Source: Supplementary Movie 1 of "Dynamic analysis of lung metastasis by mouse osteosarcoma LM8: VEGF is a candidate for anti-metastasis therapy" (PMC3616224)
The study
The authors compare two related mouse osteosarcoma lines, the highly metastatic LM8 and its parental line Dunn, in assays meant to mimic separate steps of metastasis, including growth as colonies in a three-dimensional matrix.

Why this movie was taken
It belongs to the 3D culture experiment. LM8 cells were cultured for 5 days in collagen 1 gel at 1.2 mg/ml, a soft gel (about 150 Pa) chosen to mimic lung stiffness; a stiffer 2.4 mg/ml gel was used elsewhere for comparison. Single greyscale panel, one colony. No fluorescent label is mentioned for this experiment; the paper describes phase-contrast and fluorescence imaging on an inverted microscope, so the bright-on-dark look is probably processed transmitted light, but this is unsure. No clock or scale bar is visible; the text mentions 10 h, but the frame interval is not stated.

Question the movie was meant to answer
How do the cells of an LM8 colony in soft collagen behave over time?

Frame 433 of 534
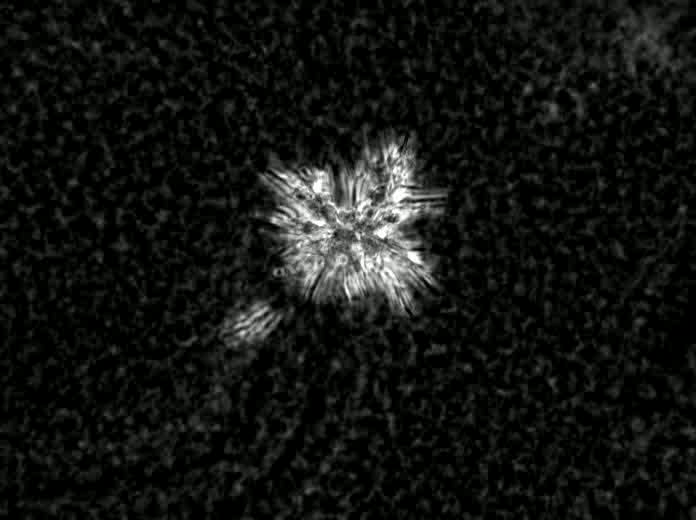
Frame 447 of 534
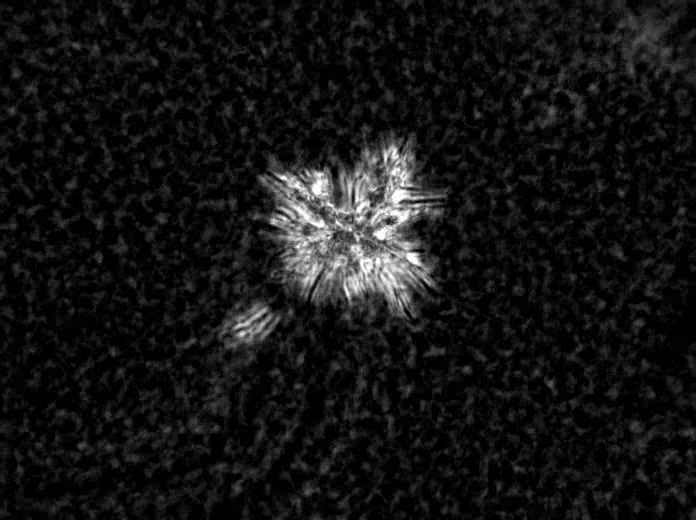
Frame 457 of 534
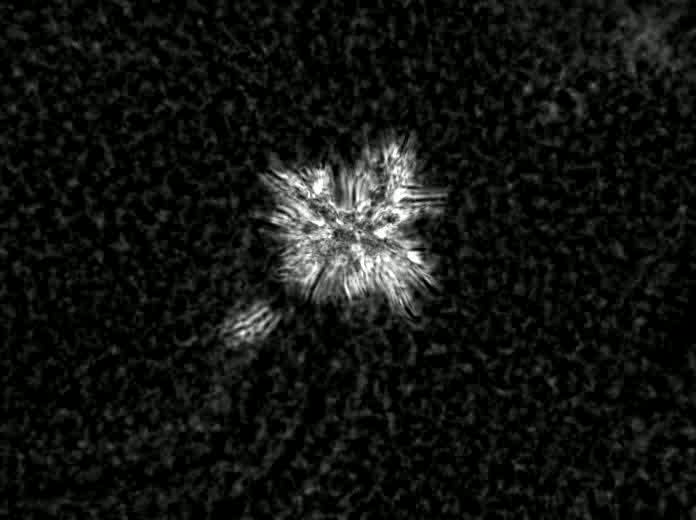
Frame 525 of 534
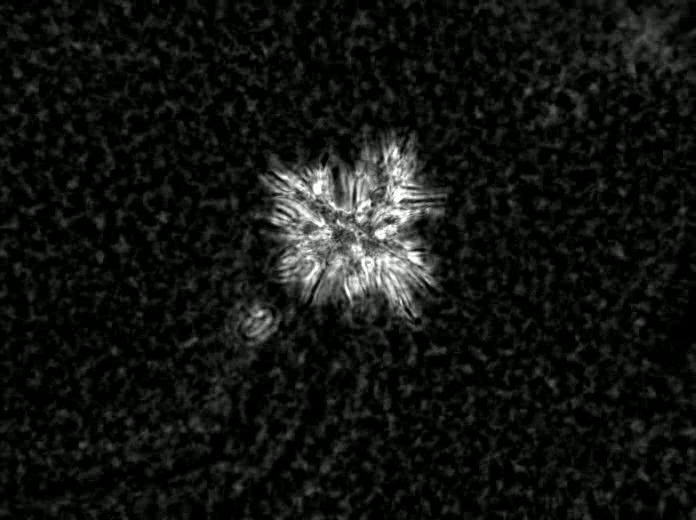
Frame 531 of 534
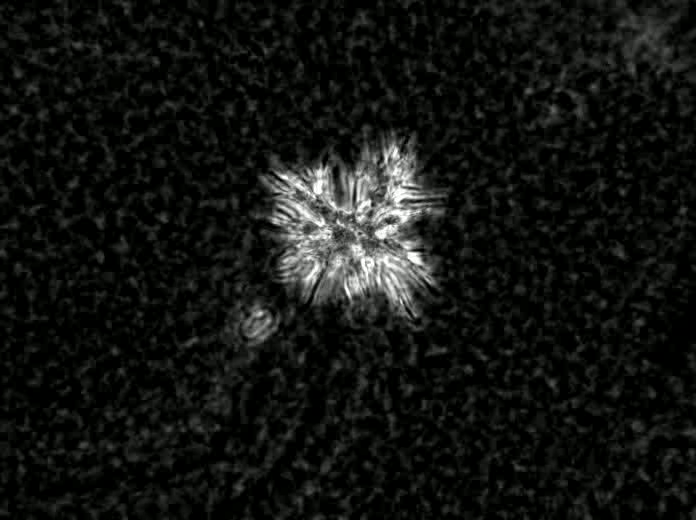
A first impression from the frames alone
The separated cell collapses into a ball mainly from its front, giving back much of its forward progress. Seen: the body is still elongated at frame 485 and compact and round by 500. Its outer end pulls back much farther than its inner end, and it stays round to 531. The ball sits near the rear of the former elongated body, so much of the outward movement made since separation is lost. Known: migrating mesenchymal cells normally release the rear and keep the front; full rounding occurs in mitosis, on adhesion loss, in an amoeboid switch or in early death. Inference: separation from the colony may have left the cell without enough adhesion or survival signal to stay spread. A checkpoint of this kind after detachment would limit dispersal even in a highly metastatic line. The link to separation rests on one cell, and about two hours pass in between if the movie spans 10 h.

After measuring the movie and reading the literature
Separated tumour body rounds up, losing forward reach
In one movie, the one tumour-cell body that left its colony crept outward for about two hours and then drew in both ends, mostly the front, to become a ball; whether it was about to divide, dying, or reacting to leaving the colony cannot be told.

Cause cannot be tested in this movie: it ends before the ball divides, dies or respreads, there is no nuclear or death marker, only one plane, and just one body separates from the colony. What follows is one event (1 of 1 separated bodies).

Seen. An arm at the lower left of an LM8 colony in soft collagen loses its link to the colony near frames 359-379, and the separated body creeps outward. With about one new image per five video frames, an image is about 5.6 min on the assumed 10 h span. After drift correction, the body keeps an aspect ratio of 1.5-1.6 up to frame 485 and falls to about 1.05 by 492-495. The outer end retreats 17 px (about 22 um), the inner end moves by 4 px; the outer end loses all its gain since frame 379, the midpoint about two thirds. The rear moves first, at 490, and the front collapses in the next images; the first reader had only the net result. The change is local: 22 of 22 other directions around the colony shift by no more than 3.3 px while those crossing the body lose 5.8 and 14 px. Gel sharpness is steady.

Inferred. Rounding before division is the likeliest single reading, at about 45%. In 3D collagen, over 95% of HT1080 cells withdraw their protrusions before dividing (PMC4872764), and LM8 proliferates well in this gel. Several measurements count against it: no division is seen, most HT1080 cells divide while still elongated, the body dims by 38%, and at about 44 um across the ball is large for one cell. Movement in depth and early death remain open.

The link to separation is not supported. About 25 images of advance lie between the two events. A ringed body at the colony edge (frames 63-144) suggests that attached cells round too, but I chose it by eye, and a blind scan shows that ring-like scores are common across the colony, so it is a weak comparator.

The other two movies are a 2D endothelial assay and cannot test this. The paper says only that LM8 cells detached and Dunn cells did not; Fig. 2 was examined whole and enlarged and shows an early still. Its PPTX supplements were unavailable. I judge the event real, ordinary in kind and unresolved in outcome. In this one case, detachment did not give sustained outward progress by the end of the movie.

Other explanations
Movement or turning in depth, about 18%. For: 38% dimming, concentric rings, one plane. Against: ordered rear-then-front withdrawal; gel focus unchanged. May accompany rounding. Not excluded.

Early death, about 15%. For: dimming, no clear respreading. Against: no blebbing or fragmentation resolved at this resolution. No marker.

Loss of adhesion or survival signal because of separation (first reader), about 10%. For: it follows separation (about frame 365). Against: about 25 images (about 2.3 h) of advance and slight brightening, 21 -> 26, come between. No control rate; n = 1.

Amoeboid switch or transient contraction, about 9%. For: outer edge moves out slightly at 533. Against: no outward displacement of the ball from 504 to 528.

Video or processing artefact, about 3%. Against: several distinct images, and 22 of 22 other directions do not collapse.

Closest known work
Nearest, opened: PMC4872764. HT1080 and MDA-MB-231 in 3D collagen: over 95% and over 99% of dividing cells withdraw protrusions; round (aspect ratio under 1.1) and elongated modes of division. Same: an elongated mesenchymal tumour cell in collagen losing its ends and rounding. Differs: isolated embedded cells, division observed. What is left as new here is only the measured loss of frontal advance in one body after leaving a colony, with outcome unknown.

PMC7887597 (passages opened): division in collagen gels, including cells spread beforehand; concerns pushing force, not colony separation.
PMC8616115 (passages opened): detachment of invasive leading cells; the passages returned say nothing of rounding afterwards.
PMC10104879, PMC7423972 (abstracts only): reduced adhesion and rounding at mitotic entry.

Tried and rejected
First segmentation box and axis missed the body; redone in a check.
Global focus jump: gel sharpness steady. Drift: measured and removed. General colony retraction: 22 of 22 other directions stable.
Ring score as a detector of rounded cells: rejected. The first control (8 chosen sites, means 0.53-0.56) looked clean, but two other chosen colony sites already scored 0.6-0.8 there, and the blind scan finds high values widely. My earlier claim that an attached body rounds in the same way is reduced to a visual suggestion.
A small ring at the colony edge near 408-440 as a shed fragment: it emerges from and merges back into the edge and does not touch the body.
Division of the attached ringed body: not resolved. Division of the ball: no cleavage seen to 533.
Searches for rounding after colony detachment found no direct report among the hits.

